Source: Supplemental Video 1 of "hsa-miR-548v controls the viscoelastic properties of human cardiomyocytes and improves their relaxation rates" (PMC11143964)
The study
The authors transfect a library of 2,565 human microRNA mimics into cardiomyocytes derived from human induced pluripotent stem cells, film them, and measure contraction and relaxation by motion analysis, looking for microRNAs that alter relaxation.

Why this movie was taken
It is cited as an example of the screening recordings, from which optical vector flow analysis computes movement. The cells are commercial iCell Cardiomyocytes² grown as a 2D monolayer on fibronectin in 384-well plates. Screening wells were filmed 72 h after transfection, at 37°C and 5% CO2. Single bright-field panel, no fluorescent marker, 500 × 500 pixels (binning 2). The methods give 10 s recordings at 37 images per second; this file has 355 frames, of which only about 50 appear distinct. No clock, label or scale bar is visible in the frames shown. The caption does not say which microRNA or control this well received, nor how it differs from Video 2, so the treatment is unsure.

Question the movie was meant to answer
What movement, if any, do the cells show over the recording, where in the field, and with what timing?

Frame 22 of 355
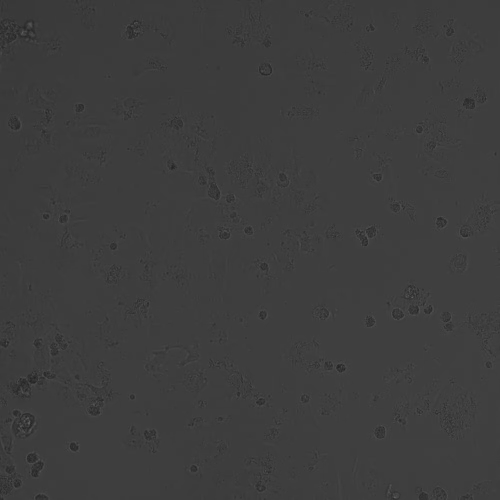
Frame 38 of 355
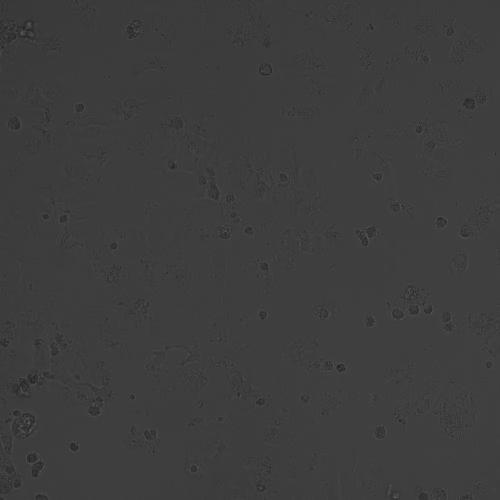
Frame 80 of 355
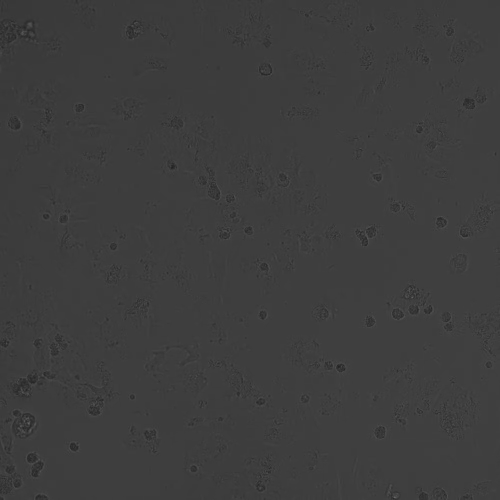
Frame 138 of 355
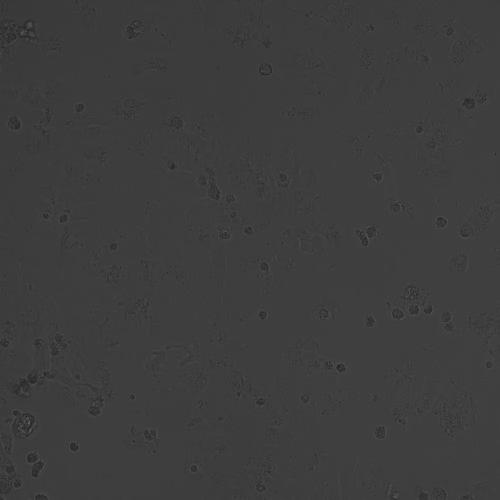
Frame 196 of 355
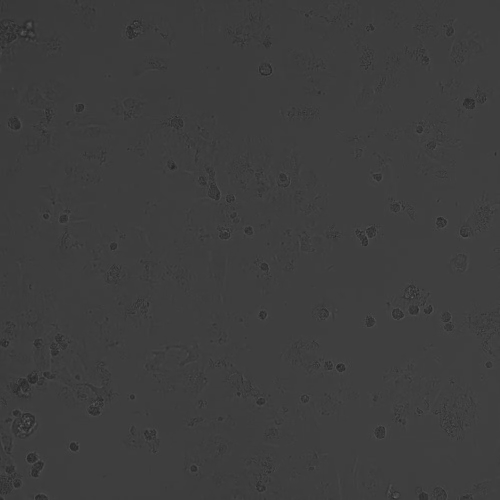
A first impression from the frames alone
Cells start each beat together but relax in a fixed, repeated order. Tracked bodies start within one or two frames of each other. The lower-edge clump has returned by about 0.3 s, while the central cluster takes nearly 0.5 s, and the order repeats in all six beats. A repeat that stable argues against noise and for a local property of the cells or their mechanics. Two explanations compete: faster calcium clearance (SERCA, sodium-calcium exchanger, shorter action potential) in some cells, or early yielding of weaker cells that are stretched by stronger neighbours still contracting. For a relaxation screen this matters, because a whole-well average could change when the mix of early and late regions changes, without any cell altering its own calcium handling. The movement is seen; the cause is inference.

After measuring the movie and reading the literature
Heart-cell patches let go in repeated order
In one filmed sheet of lab-grown human heart cells, patches start each of six beats almost together, but some move back within about 0.15-0.35 s and others stay pulled in for nearly 0.5 s in a largely repeated order, perhaps because neighbouring patches tug on one another, which this film cannot prove.

This is one well and six beats; no second 2D recording exists here, and nothing in the film measures calcium, voltage or force. What is seen is when bodies on the sheet move out and back. Why is inferred.

The reader's timing claim holds. The lower-edge clump returns at about 0.3 s and the central cluster at nearly 0.5 s, the clump first in 6 of 6 beats; the lower-left bodies come between, before the centre in 5 of 6. A top-left clump the reader missed is faster still, 0.15 s. Over all 31 trackable bodies the order is strongly repeated (W 0.67, 0 of 2000 shuffles as high), though not exact: 15 of 31 sites keep to the early or late half in every beat, against about 1 by chance. Choosing sites on three beats and testing on the other three leaves the order intact. Onsets at the clean sites fall within 65 ms.

The file is heavily compressed and motion is a pixel or less. A synthetic movie with one shared time course gives about a quarter of the spread or less and little stable order; one carrying the measured time courses gives the order back, well at mild and less well at stronger compression. The authors' flow map, almost certainly of this same recording, shows a repeatable patchwork and the same order at the reader's sites, but agrees only moderately site by site (rho 0.54).

A body moves with the sum of the pulls on it, so its return is not the relaxation of the cells beneath. Beside the central cluster one segment shortens by about 1.2%, then is stretched about 1% past rest while the cluster is still displaced, in 6 of 6 beats and under nine tracker settings. That is what tugging between unequal neighbours predicts. But only this pair and a weaker adjoining one, of 39, reverse. Yielding is favoured, at about 60%; local calcium differences are not excluded.

The paper integrates motion over the whole image. Figure 1, the screen's quality-control figure and the calcium figure show whole-field or whole-well values only. The phenomenon is known: Huethorst and colleagues mapped synchronous starts and patchy durations in the same cells on rigid plastic, with identical action potentials and a model of cells that shorten and are then stretched (PMC9299844). One of their results cuts against a simple rigid-base account: duration spread did not differ significantly between glass and hydrogel.

What remains new is modest: the order tested beat by beat, and one measured shorten-then-stretch segment. That a microRNA could shift the screen's score through patch balance is a reasonable worry, but untested.

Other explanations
1. Local differences in calcium removal or action-potential length (SERCA, NCX). About 30% as the main cause; may also be the source of unequal strength. For: a stable per-site order is what a cell property gives; PMC7511828 suggested faster calcium uptake at the sheet centre, while also allowing passive stretch. Against: it does not alone stretch a segment past rest; PMC9299844 found uniform action potentials and no marked calcium difference between substrates, but could not map fast local calcium. The source paper's calcium data are whole-well and do not decide. Not excluded.

2. Geometry: a body's motion sums pulls from all sides, so balanced pulls can return it early although no cell has relaxed. Certainly present to some degree and part of the favoured account; displacement return is not cell relaxation.

3. Compression or tracking artefact. Under 5% for the overall pattern; single low-texture sites are unreliable.

4. Activation delay by a conducted wave. Under 5%: onset range 2.4 frames against a duration range of 13.5 at clean sites, with duration counted from each site's own onset.

5. Stage drift or focus change. Very unlikely: directions differ between sites and motion is locked to the beat.

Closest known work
Nearest: PMC9299844 (Huethorst et al., J Physiol 2021; opened). Same: iCell2 cells (and Cor.4U) on fibronectin and rigid plastic or glass; grid video analysis; synchronous start followed by profiles of different shape; long and short CD50 squares side by side; whole-area profile constant from beat to beat; 10-90% spread 150 ms for CD50 and 38 ms for start (here about 200 ms for duration). It attributes this to cell-to-cell interaction on a rigid base, with a model in which cells shorten and are then stretched, and reports longer duration and weaker lusitropic response where multiphasic regions are common. Left as new here: a test of the site order beat by beat (n=31 sites, 6 beats, 1 well) and one directly measured shorten-then-stretch segment; I did not see either in the passages read.

PMC7511828 (opened): relaxation starts at the sheet centre and spreads outward, calcium uptake or passive stretch proposed. Differs: radial wave, not patchwork.

PMC13574337 (opened): tug-of-war and late overextension of sarcomeres inside single hiPSC cardiomyocytes, largely random between beats. Differs: sarcomere scale, stochastic.

PMC13628578 (abstract opening only): spatially resolved electromechanical metrics; not opened.

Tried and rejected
A 25-px tile tracker with a single reference frame left too few usable tiles. The first codec simulation was too harsh; rebuilt with a positive control. Selection bias in the 19 clean sites: tested by held-out beats, and the order survives. Role reversal as a general feature: rejected, 2 of 39 pairs, and pair B is setting-dependent. I suspected that unsigned magnitude counts overshoot as continued contraction, explaining 19.6 against 12.8 at (180,260): rejected, tracked magnitude gives 13.5, so that disagreement is unexplained. Duration is not explained by motion amplitude (r -0.13). Out-and-back loops: 18 of 31 sites keep their turning sense in 6/6 beats, 13 do not; not relied on. Searches for passive stretch and overshoot in monolayers gave nothing closer.

